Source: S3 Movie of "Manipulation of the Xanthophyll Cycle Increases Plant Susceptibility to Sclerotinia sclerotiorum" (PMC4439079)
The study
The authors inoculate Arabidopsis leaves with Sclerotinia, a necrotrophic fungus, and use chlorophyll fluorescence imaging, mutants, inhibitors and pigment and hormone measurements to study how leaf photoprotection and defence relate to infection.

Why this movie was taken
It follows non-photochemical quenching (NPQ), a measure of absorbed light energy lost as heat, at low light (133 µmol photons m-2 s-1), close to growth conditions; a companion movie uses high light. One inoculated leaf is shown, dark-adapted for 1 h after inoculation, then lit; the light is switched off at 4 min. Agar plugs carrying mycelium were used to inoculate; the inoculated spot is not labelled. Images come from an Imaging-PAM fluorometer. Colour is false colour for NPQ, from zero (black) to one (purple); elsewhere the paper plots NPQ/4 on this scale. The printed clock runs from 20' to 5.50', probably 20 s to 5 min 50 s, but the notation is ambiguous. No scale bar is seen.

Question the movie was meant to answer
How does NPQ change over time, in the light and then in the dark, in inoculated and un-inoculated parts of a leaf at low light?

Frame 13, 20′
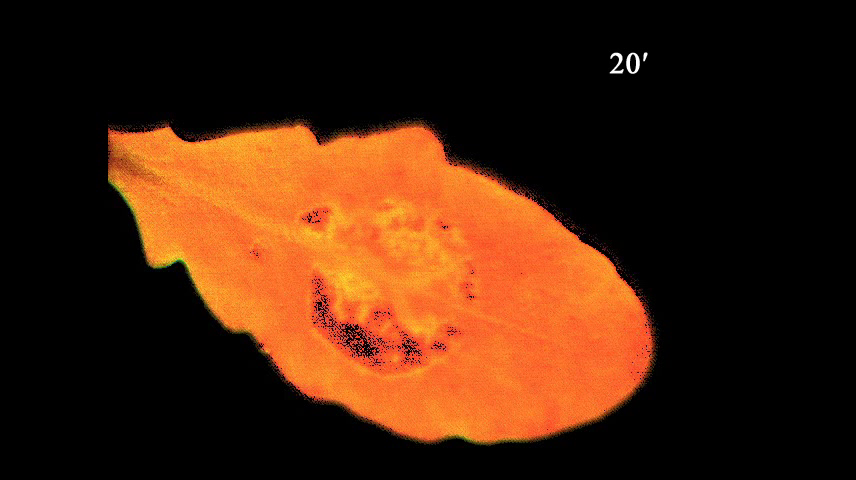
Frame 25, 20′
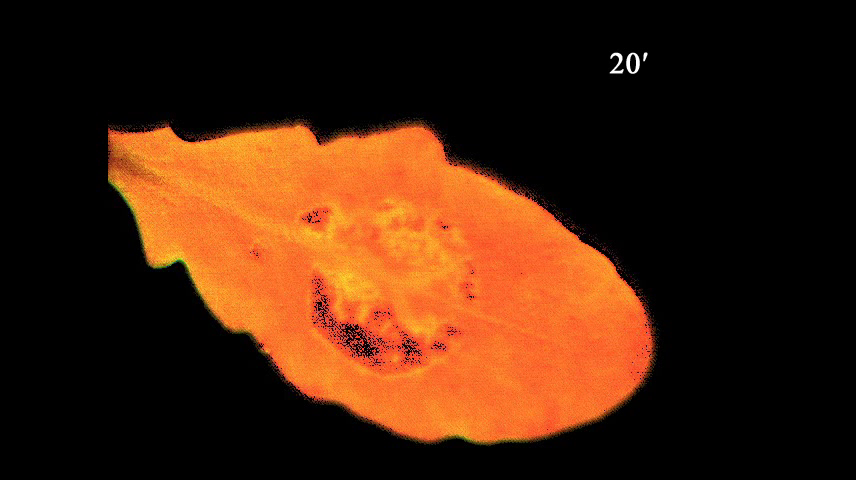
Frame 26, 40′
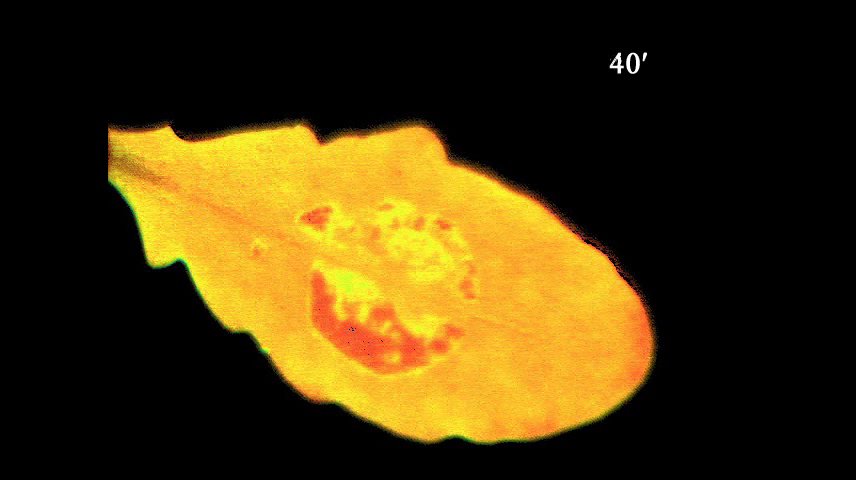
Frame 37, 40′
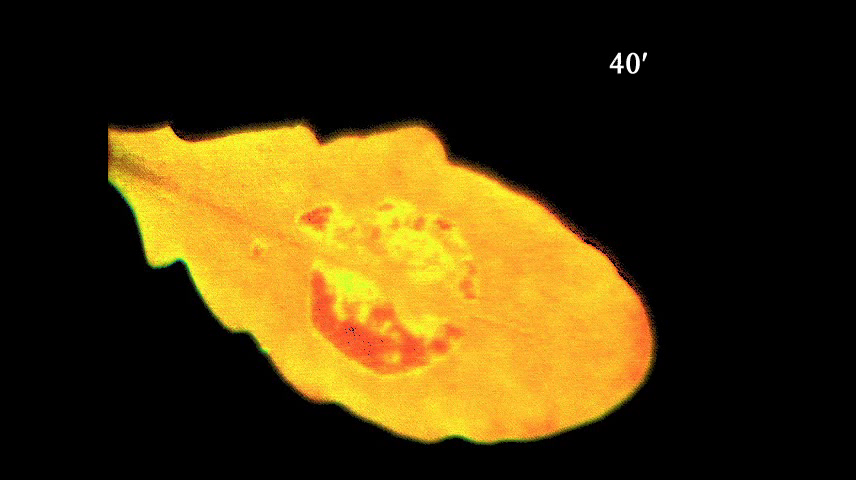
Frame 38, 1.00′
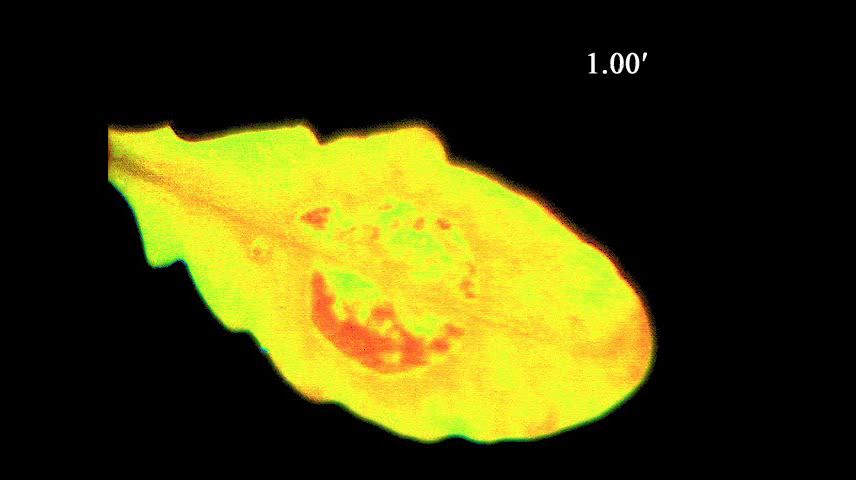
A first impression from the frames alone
The NPQ map at 20 s largely predicts which tissue keeps NPQ in darkness, with the order inverted. Seen: the crescent is near zero at 20′, lags at 1.00, climbs through all the light readings with no transient peak, then keeps its level in the dark while its early-leading inner neighbour falls to or below it. The outline at 5.50 reproduces details of the early low area, including its pointed petiole-side end and an inward lobe. Established: PsbS quenching tracks the proton gradient on both rise and fall, whereas zeaxanthin quenching and photodamage change slowly. Inference: fast quenching in these cells is weak and replaced by a slow component, such as zeaxanthin, inhibited photosystem II or acid-driven quenching. Weak ATP use alone predicts high NPQ that collapses in darkness, so it does not fit here.

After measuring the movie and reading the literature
Slow-starting infected leaf patch keeps quenching in darkness
In one leaf inoculated with Sclerotinia, a patch that was slow to start wasting light energy as heat kept doing so when the light went off, while most of the fast-starting tissue beside it let go; a second leaf showed a weaker form of this, and the cause was not tested.

The cause is untested: there are no raw fluorescence images, no pH map and no sterile-plug movie of this leaf. What follows is seen in one leaf fully and in one other weakly.

Leaves normally switch on heat loss (NPQ) within a minute of light and drop most of it soon after darkness, because the fast part follows the proton gradient (established knowledge). In the S3 leaf a crescent under the inoculated disc behaves otherwise. It is near zero at 20 s, rises without the one-minute peak seen outside, and by 4 min nearly matches the tissue inside it. In darkness its median holds (hue 0.177 to 0.189) while the early-leading interior falls from 0.193 to 0.088, the level of uninoculated tissue. The record is fifteen held images with under one pixel of drift.

The crescent's outline matches: 80% of early-low pixels are late-high, against a base of 25-29%, though the best rotated map reached 76%. The broader title fails: 40% of late tissue was not early-low, and in the upper half the 40 s map has no rank relation to the final one. In S2, slow-rising tissue loses less (0.230 to 0.171, against 0.329 to 0.146), but it does lose some, and early level does not predict absolute late level. Full hold is thus 1 of 2 leaves.

Weak fast quenching plus a slow component describes the S3 crescent. Acid is the best upstream candidate. Two patches of the pH 3 oxalate leaf start at zero, then build and keep some NPQ; a crescent in the pH 7 leaf does not. But other pH 3 tissue starts high and also keeps its NPQ, and in Fig 3D the wild-type spot both leads at 20 s and partly persists; Botrytis in S5 looks similar. Retention therefore does not require an early lag. Photodamage is less likely, since npq1, npq4 and DTT bring the average near control, but those averages rise fast and do not test the crescent. Zeaxanthin alone should speed the rise. A lowered starting Fm could compress early values.

The paper prints this leaf in Fig 2C and reports uneven infection and slow average relaxation, not the two classes. The nearest opened paper is the source itself; slow, dark-stable quenching in general is known. I found no printed report of this spatial swap, in a limited open-access search.

The deciding test is raw Fm and Fm' maps with sterile and acid-only plugs, npq1 and npq4 leaves, and at least 30 min of darkness.

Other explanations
1. Reference artefact (about 20%, may coexist): Fm already quenched before lighting compresses early NPQ. For: Fig 1A and Fig 3D show lower Fv/Fm in inoculated spots. Against: does not by itself give the later rise and hold. Untested: no raw images.
2. Photoinhibited PSII (about 10%). For: slow rise, no recovery in 2 min. Against: growth-level light for 4 min; npq1, npq4 and DTT bring the average infected signal near control, though the crescent class was not tested there.
3. Reduced ATP synthase alone (about 5% for the crescent). It predicts a fast rise, which fits the interior. The first reader's claim that it must collapse in darkness is not secure: slower proton efflux would also slow relaxation (inference).
4. Uneven plug contact, wounding, water-soaking or optics (about 15%). For: the paper blames contact differences for heterogeneity; the pH 7 leaf has an early-low crescent without fungus; no sterile plug is shown. Against: the oxalate-deficient plug shows no dark retention in Fig 3D, and the pH 7 crescent does not hold NPQ.
5. Movement, compression or display scaling (under 3%): sub-pixel drift, held images, and a related pattern in S2.

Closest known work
Nearest: PMC4439079 (source, opened). Same leaf in Fig 2C; slow average relaxation, zeaxanthin, acid and oxalate dependence. Left as new: a slow-starting subclass inside the disc that retains NPQ, seen fully in 1 leaf and weakly in 1 other. Its npq4 curves rise slowly without relaxing (Fig 4A) but reach only about 0.3.
PMC5727089 (opened, passages): Arabidopsis qZ and qI rise and relax slowly (10-60 min) and persist without a pH gradient; longer times, higher light, no pathogen.
PMC4956672 (opened, passages): burning-induced signal in pea lowers ATP synthase activity and raises NPQ; no subzone inversion in passages read.
PMC6381734 (opened, passages): registered fluorescence images of Botrytis on ice plant over hours; no light-dark kinetics by pixel in passages read.
PMC8016914, PMC6803544, PMC8000511: abstract openings only.

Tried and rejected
Drift, held frames and compression: not the cause.
Early map predicts the final map: rejected for the upper half of S3 by rank and for S2: early-low pixels late-high 89%, base 72%, rotation mean 69%, max 95%; inside eroded late tissue rho -0.09 and 0.01.
Retained fraction against early NPQ: rho -0.76 (S3 disc), -0.88 (S2 late tissue), partly built in through the 4:00 denominator; S3 drop on darkening -0.82.
S1: tissue low at PAR 40 (0.021, ring 0.061) ends at 0.295 (ring 0.202) at PAR 1175, but PAR-20 rank does not predict the end value inside the disc (rho 0.02); no dark phase.
First disc was about 17 px off centre; re-centred; the rotation null was not repeated on the re-centred disc.
Correction: an earlier draft said four S2 spots stayed low and might be dead. No spots were counted; the dim early-low pixels (1,050) rose 0.034 to 0.200 and kept 0.143.

